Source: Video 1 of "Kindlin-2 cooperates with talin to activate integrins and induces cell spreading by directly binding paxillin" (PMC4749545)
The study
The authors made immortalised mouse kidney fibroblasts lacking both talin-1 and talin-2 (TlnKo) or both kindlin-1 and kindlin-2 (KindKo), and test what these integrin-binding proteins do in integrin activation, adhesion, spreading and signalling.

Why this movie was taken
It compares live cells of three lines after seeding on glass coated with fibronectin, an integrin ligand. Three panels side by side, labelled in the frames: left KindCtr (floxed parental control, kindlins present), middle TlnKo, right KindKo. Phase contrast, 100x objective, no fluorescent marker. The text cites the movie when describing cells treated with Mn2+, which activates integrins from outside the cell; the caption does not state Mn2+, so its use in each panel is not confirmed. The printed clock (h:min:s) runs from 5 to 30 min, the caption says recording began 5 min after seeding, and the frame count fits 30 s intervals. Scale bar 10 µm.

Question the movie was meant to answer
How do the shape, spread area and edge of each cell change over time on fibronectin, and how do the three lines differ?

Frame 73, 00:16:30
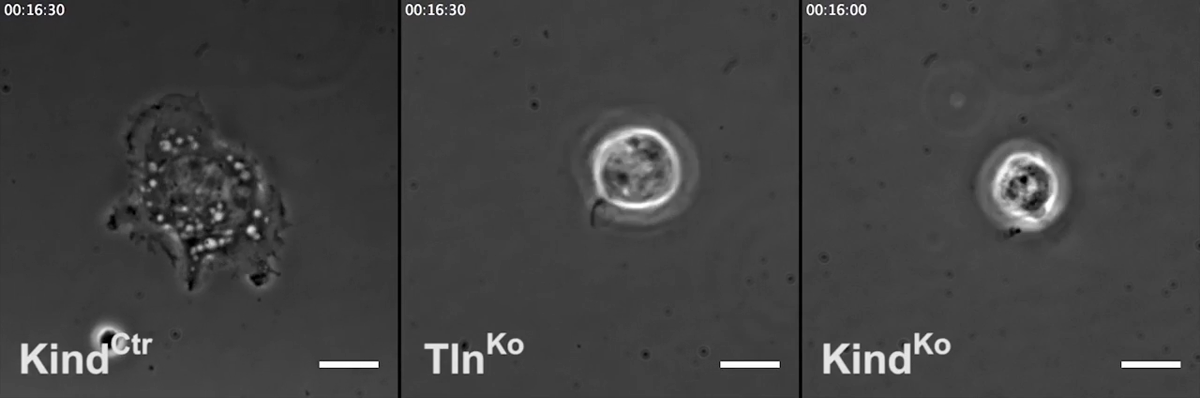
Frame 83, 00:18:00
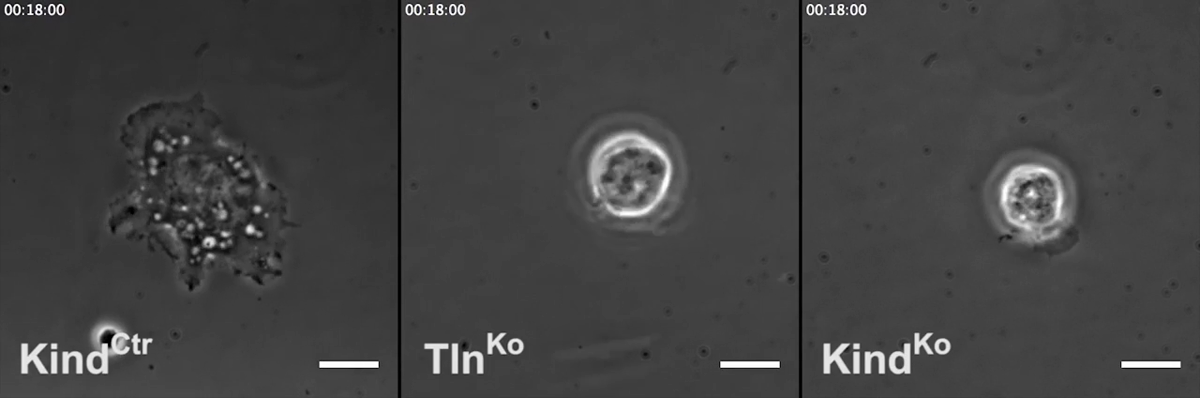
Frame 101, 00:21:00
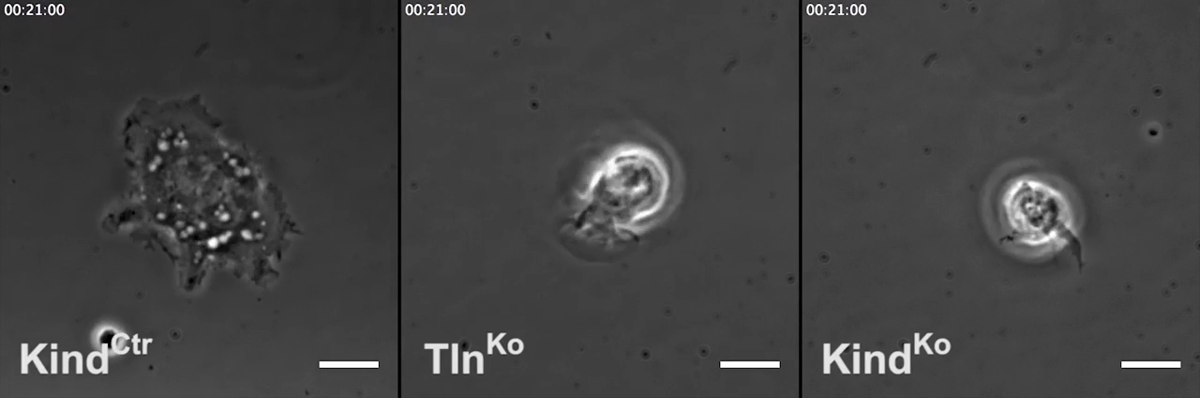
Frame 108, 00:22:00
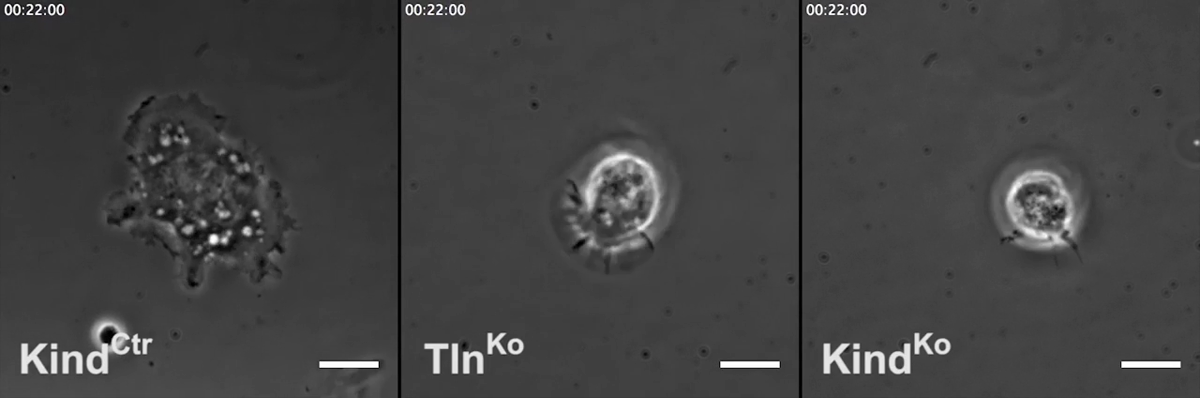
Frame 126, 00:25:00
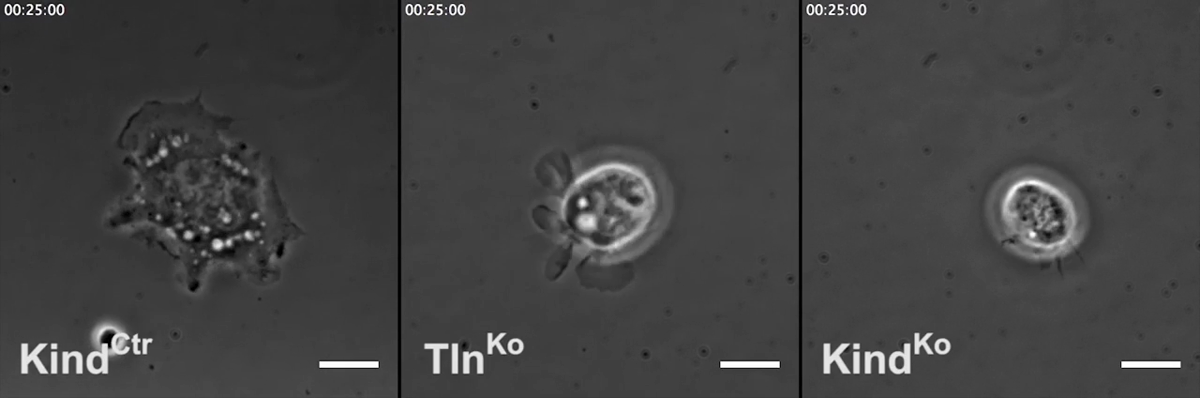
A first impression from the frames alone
The TlnKo cell body travels about 10 µm toward its unstable fans while the well-spread control stays put. Seen: between 16:30 and 30:00 the round TlnKo body shifts by about 10-11 µm toward the flank that makes the lobes and fans, while nearby specks on the glass stay still, so this is not stage drift. Most of the shift comes in small steps as fans form and fold. The control body hardly moves. Earlier notes treat the fans as failed spreading and do not mention this. Inference: repeated protrusion and collapse may still produce net transport if the front patch grips briefly while the sheet contracts, a weakly adhesive, talin-independent form of movement. Passive sway or medium flow is an alternative, particularly because the KindKo body also shifts partly in the same image direction.

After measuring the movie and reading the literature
Talin-lacking cell shifts 11 µm toward its protrusions
One round, weakly attached fibroblast lacking talin shifted about 11 µm toward the side where it made protrusions, but its steps were not tied to the folding of those protrusions, and one kindlin-lacking cell also drifted toward its own small protrusions, so the movie does not show how the cells moved.

What cannot be tested comes first: there is one cell per line, no second movie, no suspended tracer that could be followed and no adhesion marker. Cause therefore stays open.

What is seen is a shift. After its circular lamellipodium collapses at about 12 min, the TlnKo cell rounds up and protrudes on its lower-left flank. From 16:30 to 30:00 the body moves 11 µm that way, and trailing edge, body front and tips all advance 10-13 µm, so the whole cell moves.

The reader's drift control fails. Most steady specks are optical dirt, the same pattern recurring in panels of different cells. Specks on the glass drift by 1.1 µm, roughly across the path, so the corrected value is still 11.3 µm. The conclusion survives, but not for the reason given.

The link to fans folding is not supported. The cell advanced at 0.78 µm/min with small protrusions and 0.79 with large ones. One analysis seemed to show steps when protrusions shrank, but moving the measuring circle over a frozen image reproduced it, and with a fixed circle dark-area change had no relation to step size (r = -0.02, n = 28). Tips go forward with the body (r = 0.41). The dark-area test is low-powered and 30 s sampling may hide quick pulls.

Other results favour directed motion. Mean protrusion direction lies 14° from the path, and a zero-mean walk made from the cell's own steps reaches this displacement in only 3% of runs.

The KindKo cell moves 4.0-4.3 µm in 11 min, also toward its protrusions. It does make small one-sided sheets, and its two largest steps begin while one is out. So it is not a fan-free control. It shows that the shift is not confined to the talin-lacking cell, 2 of 2 mutant cells, and it leaves towing possible. The spread control shifts 1.6 µm, uncorrected.

I prefer loosely anchored wandering biased toward contacts (0.5, inferred), with active crawling (0.25) and passive movement (0.22) both open.

The paper reports collapse and protrusions motile through poor anchorage and lower adhesion; the passages and figures read give no body tracks. PMC4686655, opened, concerns talin-mutant motility. Motion without strong adhesion is known in other cells (abstracts). What is new is a measured shift in single cells: a modest lead.

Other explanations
1. Active, talin-independent crawling or towing (0.25). For: directional bias, net shift p = 0.03 v a zero-mean walk, new glass reached, 2 KindKo sheet events followed by the largest steps. Against: no link between step and protrusion change, tips advance with the body instead of folding back as it comes up. In TlnKo, collapse intervals were forward in 3 of 3 (outline) or 4 of 5 (dark area), but other intervals also in 17 of 25 and 16 of 23. Fast pulls under 30 s could be missed, and a planted effect was recovered only weakly with the dark-area measure (r = -0.33, p = 0.09), so this null is low-powered.
2. Passive flow or undirected wobble (0.22). For: both mutants move +y; weak step statistics. Against: opposite x directions and no cross-panel step correlation (x 0.07, y -0.37), but panels may not be simultaneous. No suspended tracer could be followed.
3. Stage drift as main cause (0.01): real but 1.1 µm and roughly across the path.
4. Focus or segmentation (0.02): front, rear and tips agree, though the halo changes.
5. Return after recoil: 2.5 µm recoil from 9:00 to 14:00, yet 11.0 µm from the 9:00 position at the end; a minor part.

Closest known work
Nearest opened: PMC4749545 (source): same cells, reports collapse and poorly anchored motile protrusions; new here is only the measured whole-cell shift of 1 TlnKo and 1 KindKo cell.
PMC4686655 (passages opened): talin-null collecting duct cells with talin deletion mutants are largely unpolarised and less motile than with full-length talin; the passages read give no track of unrescued cells.
PMC4172474 (abstract only): Dictyostelium moves quickly without focal adhesions. PMC2276041 (abstract only): amoeboid T-cell motion with low-affinity contacts, 3D. PMC4072770 (abstract only): amoeboid-like protrusions with poor adhesion after Arp2/3 inhibition.
Searches, open titles and abstracts only, gave no track of talin-null fibroblast bodies.

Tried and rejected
Registration on background specks (zero drift) rejected: specks are optical dirt. A check gave no output, rerun as a check. Control markers C1-C3 not reliably tracked. Debris detection gave no flow tracer. 'Pale area' in a check includes the halo (about 230 µm² throughout), so its null correlations (-0.08, -0.06, 0.01), lag values (-0.37 and 0.36) and direction p = 0.04 are not used. An outline test seemed to support towing (step v area change r = -0.50 TlnKo, -0.53 dark area KindKo), but freezing the image and moving only the circle gave -0.99, and a fixed circle reversed it to +0.46 and +0.91: the outline result is geometric; KindKo dark area fell to -0.14. The fixed outline sign itself includes the moving halo. My first draft said KindKo has no comparable fans; a check shows it makes small sheets, so that was withdrawn. KindKo step statistics of a check use repeated images and are replaced by checks.

